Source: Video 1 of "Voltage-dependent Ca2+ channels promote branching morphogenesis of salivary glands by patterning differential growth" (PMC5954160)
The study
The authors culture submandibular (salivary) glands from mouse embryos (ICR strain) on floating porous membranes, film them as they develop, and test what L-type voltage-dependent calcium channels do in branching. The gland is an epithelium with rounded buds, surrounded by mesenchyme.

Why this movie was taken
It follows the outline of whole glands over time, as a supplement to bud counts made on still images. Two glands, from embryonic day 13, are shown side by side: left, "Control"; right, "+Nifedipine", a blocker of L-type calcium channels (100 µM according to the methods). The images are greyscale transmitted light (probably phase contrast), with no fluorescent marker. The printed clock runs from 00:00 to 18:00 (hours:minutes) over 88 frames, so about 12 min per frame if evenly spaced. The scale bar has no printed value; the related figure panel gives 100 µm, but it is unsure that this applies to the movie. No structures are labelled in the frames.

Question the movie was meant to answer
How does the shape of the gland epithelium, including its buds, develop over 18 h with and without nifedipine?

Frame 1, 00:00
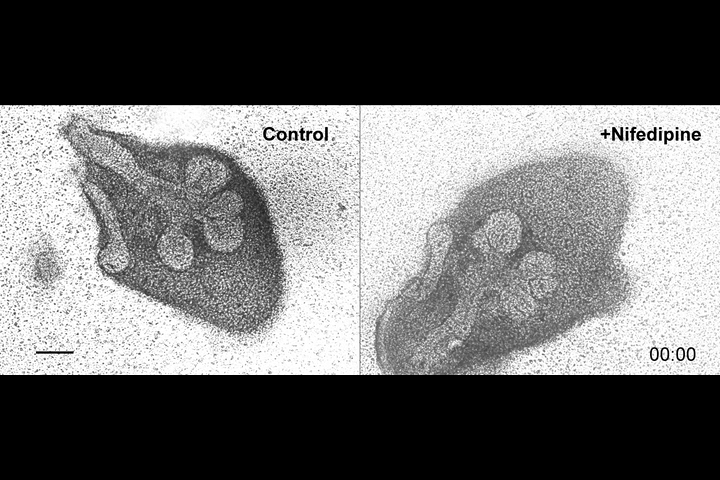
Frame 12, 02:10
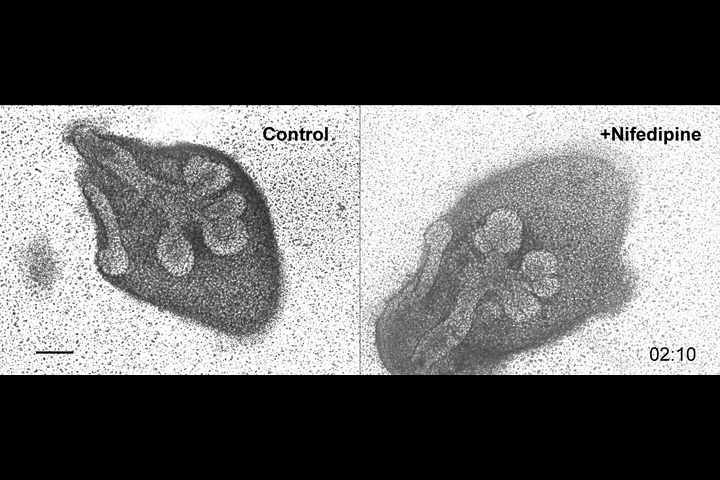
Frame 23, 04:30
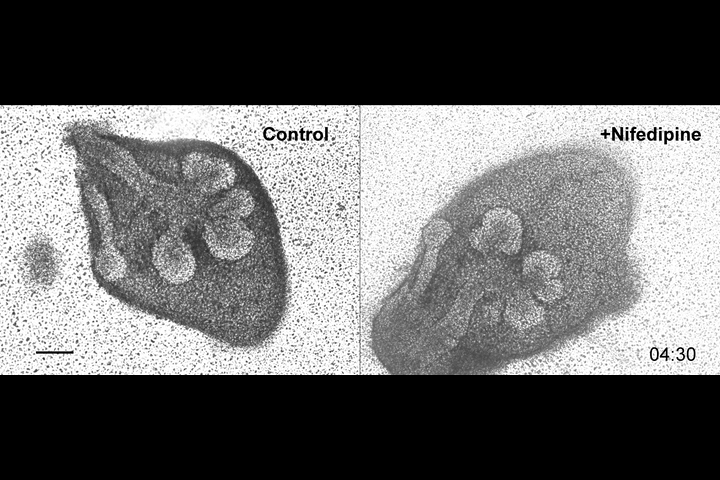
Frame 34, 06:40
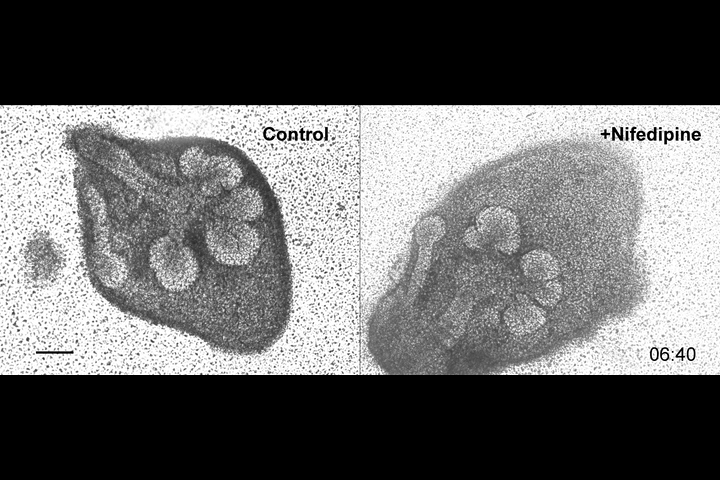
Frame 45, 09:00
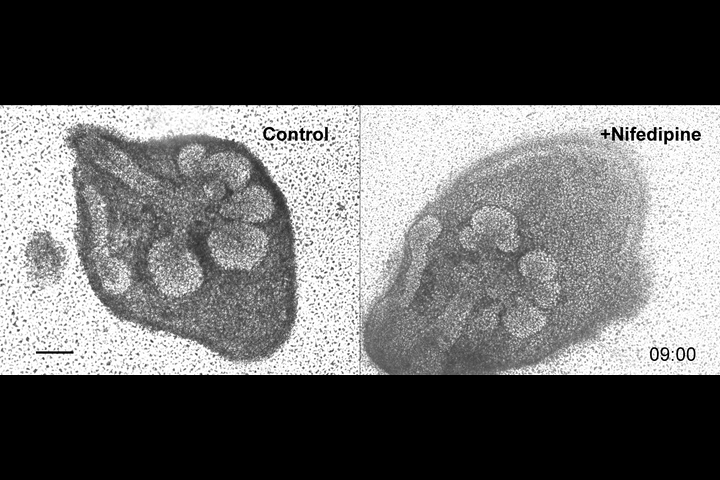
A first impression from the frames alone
Furrows already present keep separating lobes under nifedipine, but no clear new lobe is added. Seen: the side lobe, the two-lobed cluster and the lowest bud sharpen and round up over 18 h. Every clear treated lobe traces to a furrow visible within about two hours of the start, while the control repeatedly cuts new notches into smooth bud faces. Established: cleft initiation and cleft progression are separable steps in this gland. Inference: L-type channel block, or an off-target effect at 100 µM, may spare progression of committed clefts while limiting bud expansion and initiation. There is one gland per condition and the starts were unequal.

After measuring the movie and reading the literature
Drug-treated gland keeps old furrows, gains no lobe
In one mouse salivary gland treated with a calcium-channel blocker, most furrows present at the start were kept, one of four faded, the buds barely grew and no lasting new lobe appeared in 18 hours, while the untreated gland kept cutting new furrows.

The question that matters, whether nifedipine spares the progress of existing clefts while blocking new ones, cannot be tested here: the drug is on from the start, there is one gland per condition, and no other movie contains a treated gland. What can be checked is the shape of the buds.

No lasting new lobe appears in any of three traced treated outlines. The same tracer finds three new clefts, 3.7 to 5.4 pixels deep, in two control outlines, over null faces of 0.5 to 1.8 pixels, with single faces up to 2.3. The treated buds also hardly enlarge, 1.25 to 1.45 fold against more than 4 fold. The paper states this result and draws it in Fig. 1H.

The claim that old furrows keep separating is only partly right. Of four treated furrows present early, two stay clearly dark to the end, one lies near the null level throughout, and one, between the lobes of the crescent cluster, loses its groove after about 9 to 10 hours. The three clear ones are darkest within the first 10 hours and end no darker than they began. The side lobe's outline notch deepens from 3.5 to 5.4 pixels and ends at 1.7.

I do not read this as general fading. The control's old notch also shallows, from 12.2 to 5.3 pixels, contrast falls in both glands, and the cluster's outline notch and groove darkness disagree in time. The cluster groove's loss remains after dividing by flank brightness, 0.21 to 0.06, while its two neighbours stay at 0.22 and 0.28; a local change of tilt or depth could still do this.

One event speaks against a complete block of initiation. A dent on the right of the big bud, which the first reader missed, reaches 3.4 pixels at frames 38-50 and then disappears. The authors put a mid-blue initiation arrowhead near there, and a late red one on top that I could not match to a notch. Against my account, Fig. 1I shows starting notches that look deeper after 12 hours in treated isolated epithelium.

The plainest account is an arrest of growth and branching in which old furrows are mostly held. It fits the paper's fewer mitoses and lower ERK activity and earlier work, summarised in PMC3836695, in which blocking proliferation reduced progressing but not initiated clefts. This cause is inferred, and off-target effects at 100 µM remain open. The finding is mostly the source's own result; what is left over is the loss of one groove in one gland.

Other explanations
1) First reader: progression of committed clefts spared, initiation blocked. About 15%. For: no lasting new lobe; 2 of 4 old grooves clearly kept; Fig. 1I. Against: 1 of 4 lost; none of the 3 clear grooves ends darker than it began; one dent does start; the authors mark later initiation points (mid-blue and red arrowheads) on the treated outline.

2) Optical change hides or pales grooves. About 20% as the main reason for the late paling. For: lobe-minus-mesenchyme brightness falls from +22/+24 to -5/-10 in the treated gland, and control grooves also lose contrast. Against: dividing by flank brightness still gives a loss for the cluster groove, 0.21 to 0.06, while its two neighbours stay at 0.22 and 0.28.

3) Toxicity or off-target action at 100 µM; not exclusive of the best explanation. For: dim bud centres with bright rims; graded dose effect with few buds at 100 µM. Against: nothing here tests it.

4) Unequal starting stage of the two glands. About 5% alone; the paper's bud counts (n = 5-7) also fall.

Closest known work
PMC5954160 (source, opened): same glands; reports no additional buds and failure of new clefts to progress, and plots outlines. Left over: the fate of each old furrow over time.

PMC3836695 (opened, passages), nearest other paper: same gland; initiation, stabilization, progression and termination as separate steps; failed clefts regress; hydroxyurea reduces progressive but not initiated clefts. Differs: no calcium-channel blocker.

PMC4398443 (opened, passages): melatonin inhibits cleft formation in this gland; different agent.

PMC3840017 (opened, passages): mouse lung; nifedipine doubled branching, and it cites that nifedipine leaves lung cleft formation unaffected; different organ and opposite direction.

PMC7801450 (listing only, not opened): duct patterning in this gland.

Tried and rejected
My first draft said that old furrows in general deepen and then fade. Measuring all four narrowed this to 1 of 4, and the control notch also shallows, so the general claim is withdrawn. The draft's statement that the gap beside the lowest bud widens to the end was by eye; its darkness goes 36, 48, 34, and width was not measured. Discarded measures: threshold mask with edge profile, contaminated by bright mesenchyme specks; hull depth saturated by its search window. No repeated frames. A late cleft on top of the big bud was looked for and not found. Literature searches gave no closer case.

